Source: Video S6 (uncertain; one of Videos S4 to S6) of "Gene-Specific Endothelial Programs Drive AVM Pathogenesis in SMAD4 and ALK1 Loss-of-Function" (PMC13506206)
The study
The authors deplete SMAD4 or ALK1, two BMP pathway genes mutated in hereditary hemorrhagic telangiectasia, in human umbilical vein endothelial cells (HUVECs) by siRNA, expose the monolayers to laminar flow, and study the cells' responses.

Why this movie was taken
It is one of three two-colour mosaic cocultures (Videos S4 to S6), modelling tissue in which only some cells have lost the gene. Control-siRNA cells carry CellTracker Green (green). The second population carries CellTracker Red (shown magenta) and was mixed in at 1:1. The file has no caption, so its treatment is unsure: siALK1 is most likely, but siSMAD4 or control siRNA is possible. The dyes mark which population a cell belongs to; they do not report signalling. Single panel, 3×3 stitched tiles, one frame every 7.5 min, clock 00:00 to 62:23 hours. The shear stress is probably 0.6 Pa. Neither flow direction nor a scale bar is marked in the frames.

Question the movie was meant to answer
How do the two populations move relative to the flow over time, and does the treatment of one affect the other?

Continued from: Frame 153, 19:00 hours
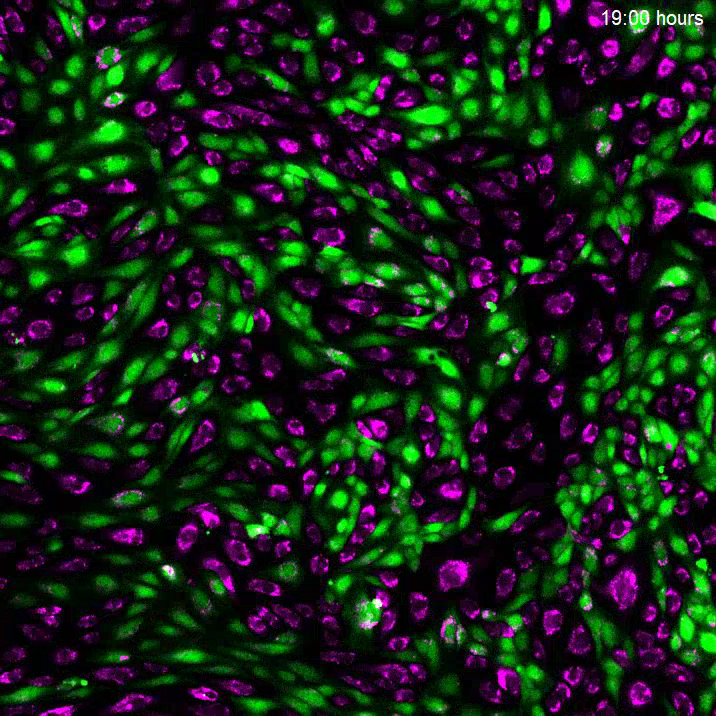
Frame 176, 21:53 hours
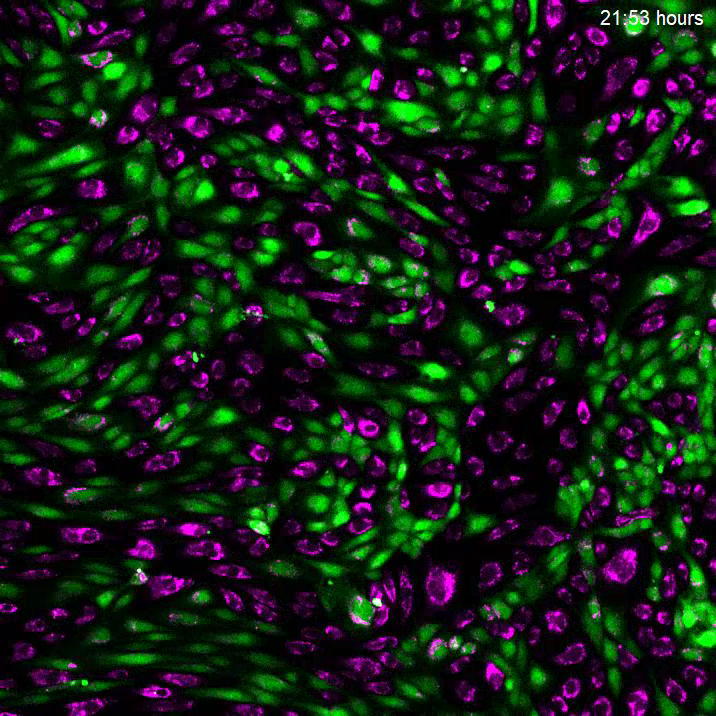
The sheet is becoming polarised region by region, with the clearest alignment still at lower left. There, CellTracker Red cells that stood upright or oblique, including a large tilted one, swing towards a left-right axis as they advance left, and control cells beside them lie in near-parallel rows. This probably reflects actin and adhesions reorganising along the direction of travel, perhaps helped by packing. Debris near the bottom left edge stays put, so the cells are migrating.

Order is still reversible and incomplete. Of the two CellTracker Red cells that had elongated at upper left, one stays long but the other becomes plump again; at upper right, control cells lengthen obliquely instead. The large CellTracker Red cell at lower right now shifts upward. Leftward movement is modestly faster in CellTracker Red cells than in control cells around them.

Left of centre, a small bright control cell, one of a close pair, rounds up, blebs at about 21:30, and by 21:53 is a scatter of fragments over the adjacent CellTracker Red cell. This again resembles apoptosis. The CellTracker Red cell keeps its ring-like body beneath the fragments and the other control cell of the pair remains, so the death is confined to one cell; uptake by the neighbour is possible but not shown.

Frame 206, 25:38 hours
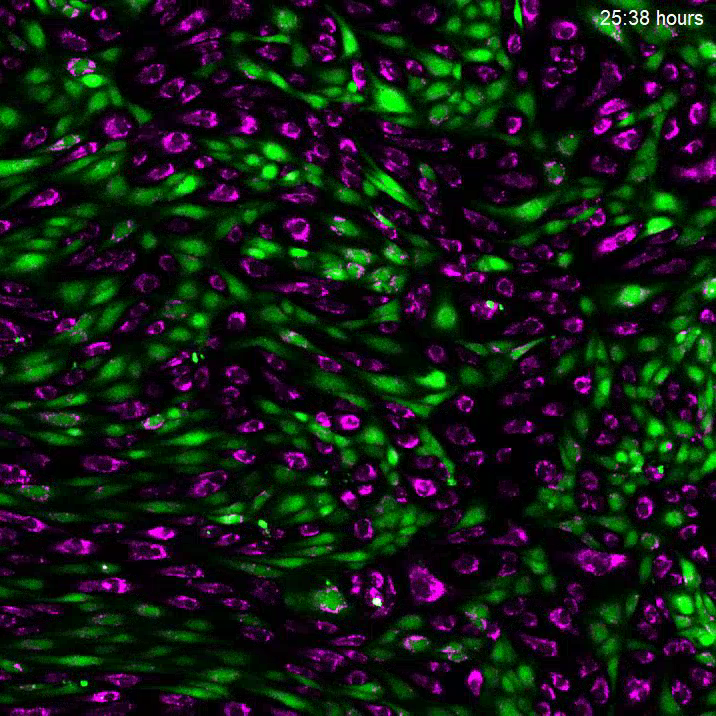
Left-right alignment is spreading beyond the lower left, and in the upper right cells of both populations now lengthen as they crawl left. The triangular CellTracker Red cell there swings into an oblique, nearly left-right spindle over about two hours, while a large control cell to its left changes from a broad, rounded body into a long one with a thin leading process. Their actin and adhesions are probably being reorganised along the direction of travel. The large CellTracker Red cell at lower right stops rising, moves left and flattens along the same axis.

At lower left, both populations form more regular rows, and the control cells around the central swirl begin to flatten and open out. At right, however, control cells remain cobblestone-like or form upright columns, so alignment is still regional. About 84% of control and 88% of CellTracker Red cells now move left; the difference in speed between them is small and uncertain here.

Below centre, a control cell crawls left off the nearly stationary mixed-dye clump, which CellTracker Red signal now surrounds, perhaps passing debris contact to neighbours. The control fragments left of centre persist.

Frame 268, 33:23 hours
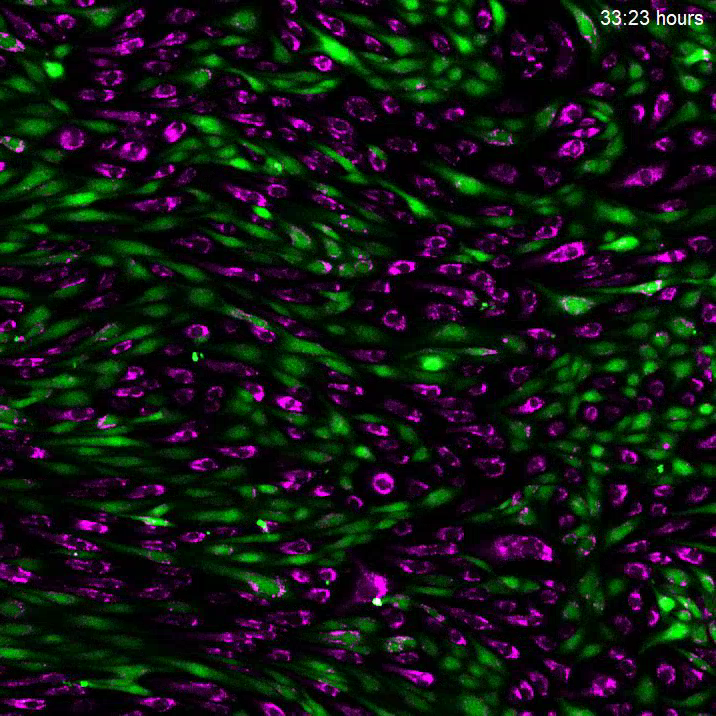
The monolayer now shares a largely left-right axis, so alignment has become a property of the sheet rather than of a few regions. In the central swirl, plump control cells slim and fall into sloping rows over several hours, and CellTracker Red cells among them turn from round to oval or spindle-shaped. Such slow, shared change suggests actin and adhesion remodelling along a common cue, probably flow, with crowding helping neighbours conform. The axis matches the leftward travel, which would fit migration along the flow axis, though its upstream end remains unknown.

At right, large cells of both populations advance left, while the fragments left of centre stay fixed. More than nine in ten cells of each population now move left, and CellTracker Red cells cover about a fifth to a quarter more ground than control cells. Neither visibly aligns first, although the two dyes outline cells differently. Some CellTracker Red cells stay round, and control cells at right keep cobblestone patches and upright columns, so order is incomplete.

Below centre, another large CellTracker Red cell crawls onto the stationary mixed-dye clump, supporting the idea that debris contact passes between cells, though uptake is unproven.

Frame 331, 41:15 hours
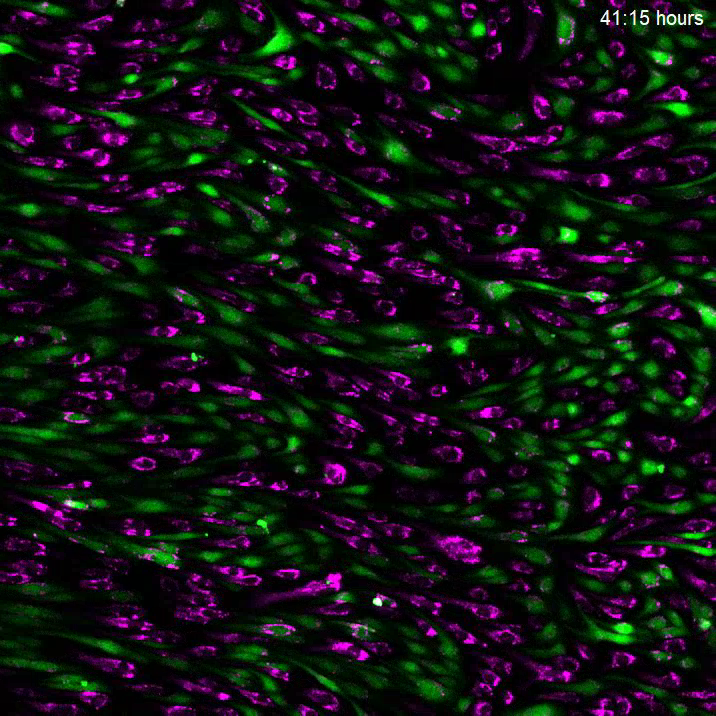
Alignment now reaches the right side of the sheet, where it had lagged, and cells of both populations stretch along the axis they travel. At upper right, one CellTracker Red cell extends a long process to the left by about 37:15 while its bulky body stays behind, suggesting that front protrusion outpaces rear release. Two below it become narrow bars, and control cells nearby form a thin, nearly left-right chain. Lower-right control cells begin to lie flatter too, although some cobblestone patches and an upright column remain.

Leftward migration peaks around this time at roughly a fifth of a cell length per hour. Nearly every tracked cell of either population moves left, and CellTracker Red cells lead by only about a tenth to a seventh on average, with wide overlap. Individuals still differ: right of centre, a bright round control cell moves right until about 37:15, then stalls and becomes spiky, while another above it travels left yet shortens, so migration and elongation remain separable.

Below centre, the large CellTracker Red cell stretches left and leaves the mixed-dye clump behind, which favours temporary contact over uptake by this cell.

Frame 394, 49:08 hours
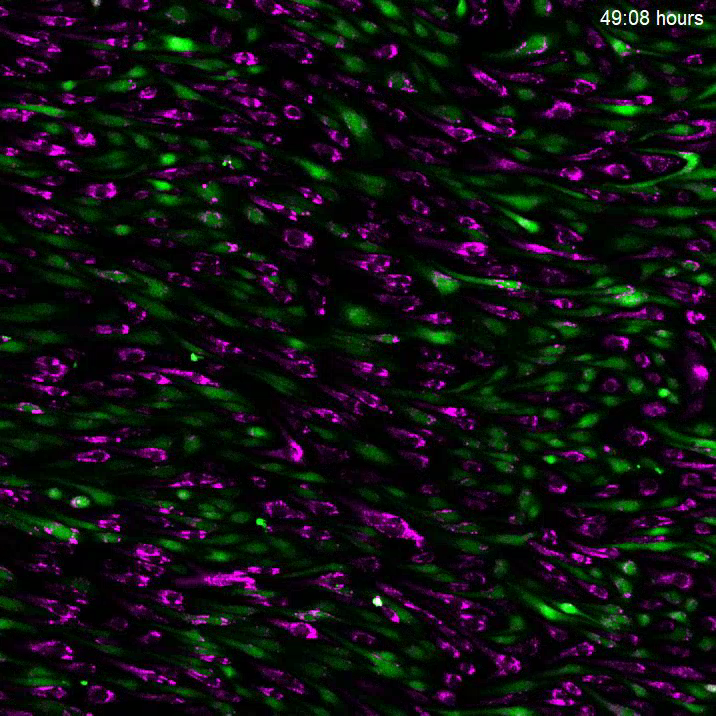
Both populations keep crawling left, and holdouts from the last note now join the shared axis. The spiky control cell right of centre stays stalled until about 46:30, then moves left and lengthens. The bright control cell above it moves left throughout, and from about 45:15 exchanges its compact shape for a teardrop with a thin leading process. Probably each re-establishes a stable front while its rear detaches, so the earlier shortening was temporary.

CellTracker Red cells do the same. Below centre, the large cell's bulky body catches up with its long leftward process, the expected sequel to protrusion before rear release. The large one to its right advances about as far and elongates, while a round one near the centre sprouts a process toward upper left. Many tracks tilt slightly upward with the cell axes, so polarity and movement are now better matched. Fixed debris again excludes stage drift.

Control cobblestone patches remain at right. Speeds vary within both populations, and neither clearly leads.

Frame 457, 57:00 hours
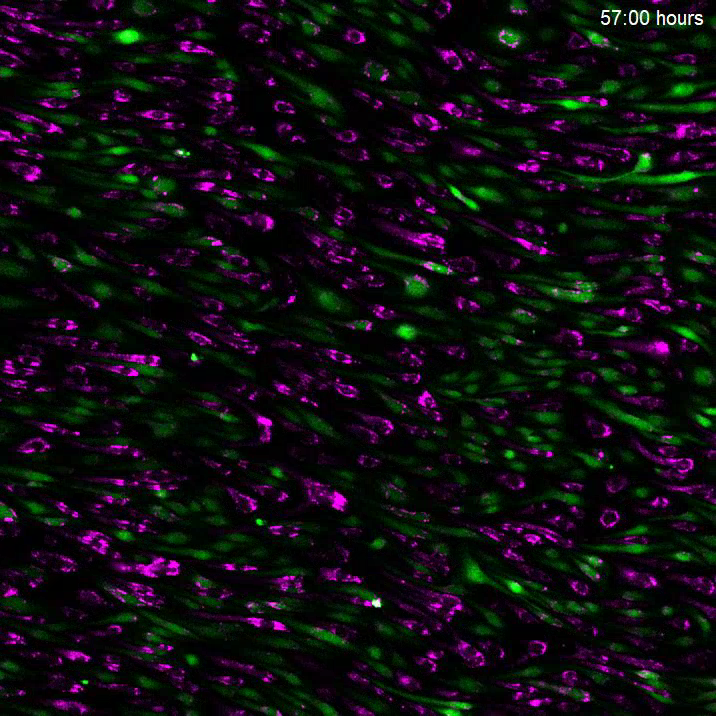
Both populations keep crawling left and slightly up, now somewhat more slowly than around 40 hours, and the sheet largely holds its shared axis while individual cells still re-polarise. The slowing is similar in both, so it probably reflects adaptation of the sheet, crowding or ageing cultures rather than one genotype. At the right edge, an upright CellTracker Red cell swings round and spreads a broad process to the left, probably a leading lamella built as its old attachments release. At upper right, a control cell with two long arms around a CellTracker Red neighbour loses the upper one as both move left, leaving a single long process. It probably stabilises one front at the other's expense.

The large CellTracker Red cell below centre advances about as far as the fastest control spindles, and the average gap between populations is too small to resolve in this interval. Alignment remains reversible: a long control cell near the top becomes round, and control cobblestone patches persist at right.

Mixed-dye specks at upper left travel left steadily with the cells, while other fragments stay fixed. That favours carriage on or inside a living cell, though uptake is unproven.

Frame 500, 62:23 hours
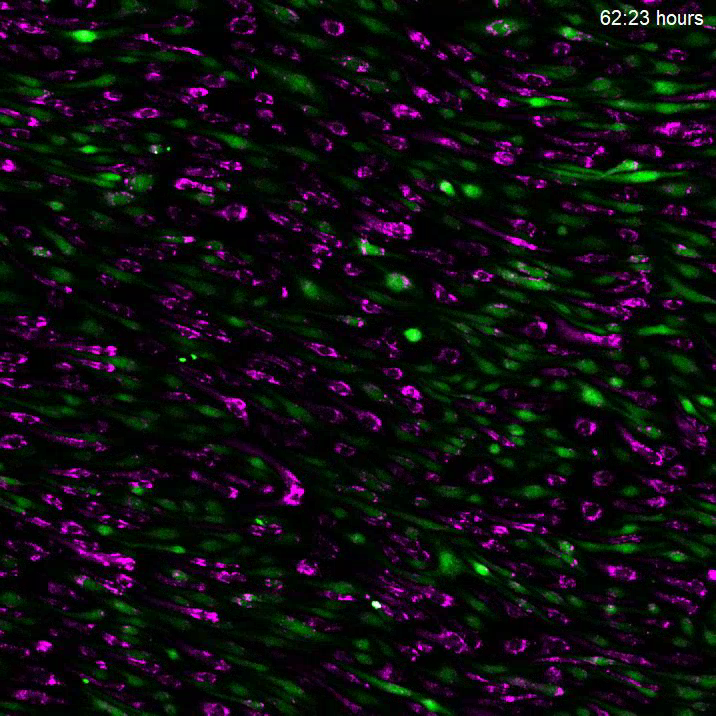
By the end, the monolayer is still migrating left and slightly up as one aligned sheet, with both populations mixed in it, but at about two-thirds of its earlier peak speed. Several cells repeat the cycle of front extension and rear release. The large CellTracker Red cell below centre draws out a long process to the upper left, and the large one at right spreads a broad, fan-shaped front, probably a lamella, as its bulky body follows. Near the centre, a control spindle's body advances into the space of its long leading process and becomes shorter. At upper right, a knobbed control cell flattens into the row of control cells beside it.

Not every cell conforms: a round control cell near the centre drifts slightly right, and another above it shortens while moving left. The mixed-dye clump stays fixed, so this is crawling.

Displacements overlap almost completely between populations, and any remaining CellTracker Red lead is too small to resolve over these hours. Such convergence could reflect neighbour coupling, similar intrinsic responses, or control siRNA in both; without flow direction or separate cultures, the movie cannot decide.

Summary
Endothelial cells sense shear through junctional and other mechanosensors, and in other work they remodel actin, polarise and often migrate upstream. This mosaic sheet began near-confluent, with local streams. Loose bodies washed away at 00:38–01:00, probably at flow onset, and cells of both populations became more compact. Several control cells then collapsed and fragmented as if apoptotic (02:53–06:30), and neighbours occupied their places.

A leftward bias emerged between about 03:30 and 07:00, first mainly in CellTracker Red cells; control cells had largely caught up by 08:30. Cell shapes still followed local packing, and at right many control cells stood across the direction of travel. Cells repeatedly extended fronts and released rears, so many shape changes were reversible. Alignment with travel began at lower left from about 15:00, extended to upper left by 19:00, covered much of the sheet by 33:23, and reached the right side by 41:15. Migration was fastest at roughly 30–42 hours and had slowed by about a third at 62:23, when both populations formed a mixed, largely aligned sheet moving left and slightly up. Directed migration therefore preceded sheet-wide alignment.

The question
The movie answers this partly. Both populations crawl the same way and stay interleaved to 62:23. Tracking shows a difference in timing and speed: at about 03:30–07:00 CellTracker Red cells moved left roughly twice as fast as control cells near them, and later they kept a lead of about 10–25% with wide overlap. The two sister mosaics show no consistent early lead of this size, but late gaps of similar direction in both, so the later lead may partly come from the dyes. Leftward migration also became strong in the sisters only after about 27–40 hours. Fixed debris rules out stage drift.

Whether they move against or with the flow cannot be judged, because its direction is unmarked. In other work, SMAD4-depleted HUVECs align and polarise against flow more than controls (PMC10503796), while Alk1 mutation disrupts flow–migration coupling in mouse retina (PMC9160721); an early lead fits the first better but does not identify the siRNA. Nor can the movie show whether treatment of one population affects the other. That needs the treatment's identity, separately cultured populations and a matched control–control mosaic.

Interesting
First, alignment appeared first at lower left, where cells of both populations also crawled fastest, and last at right, where control cells barely advanced (19–24 hours). Fast travel may align cells, aligned cells may travel faster, or local shear and packing may differ. The sequence is fairly sure, the cause is not. Replicates with reversed flow, measured shear and VE-cadherin perturbation could test it.

Second, control fragments left of centre, present since about 05:23, and the mixed-dye clump below centre stay nearly fixed to 62:23 while cells of both populations move past. This weakens engulfment by migrating cells at these two sites; the debris may be stuck to the substrate. I am moderately sure. Confocal sections with membrane and lysosome markers would show whether it lies beneath or inside cells.

Third, some very large CellTracker Red cells start almost stationary, yet later polarise and migrate about as far as smaller cells. They could be polyploid or senescent, or enlarged by knockdown, though large control cells also exist. Their movement is fairly sure, their identity is a guess. DNA content, senescence markers and size distributions across siRNAs would help.

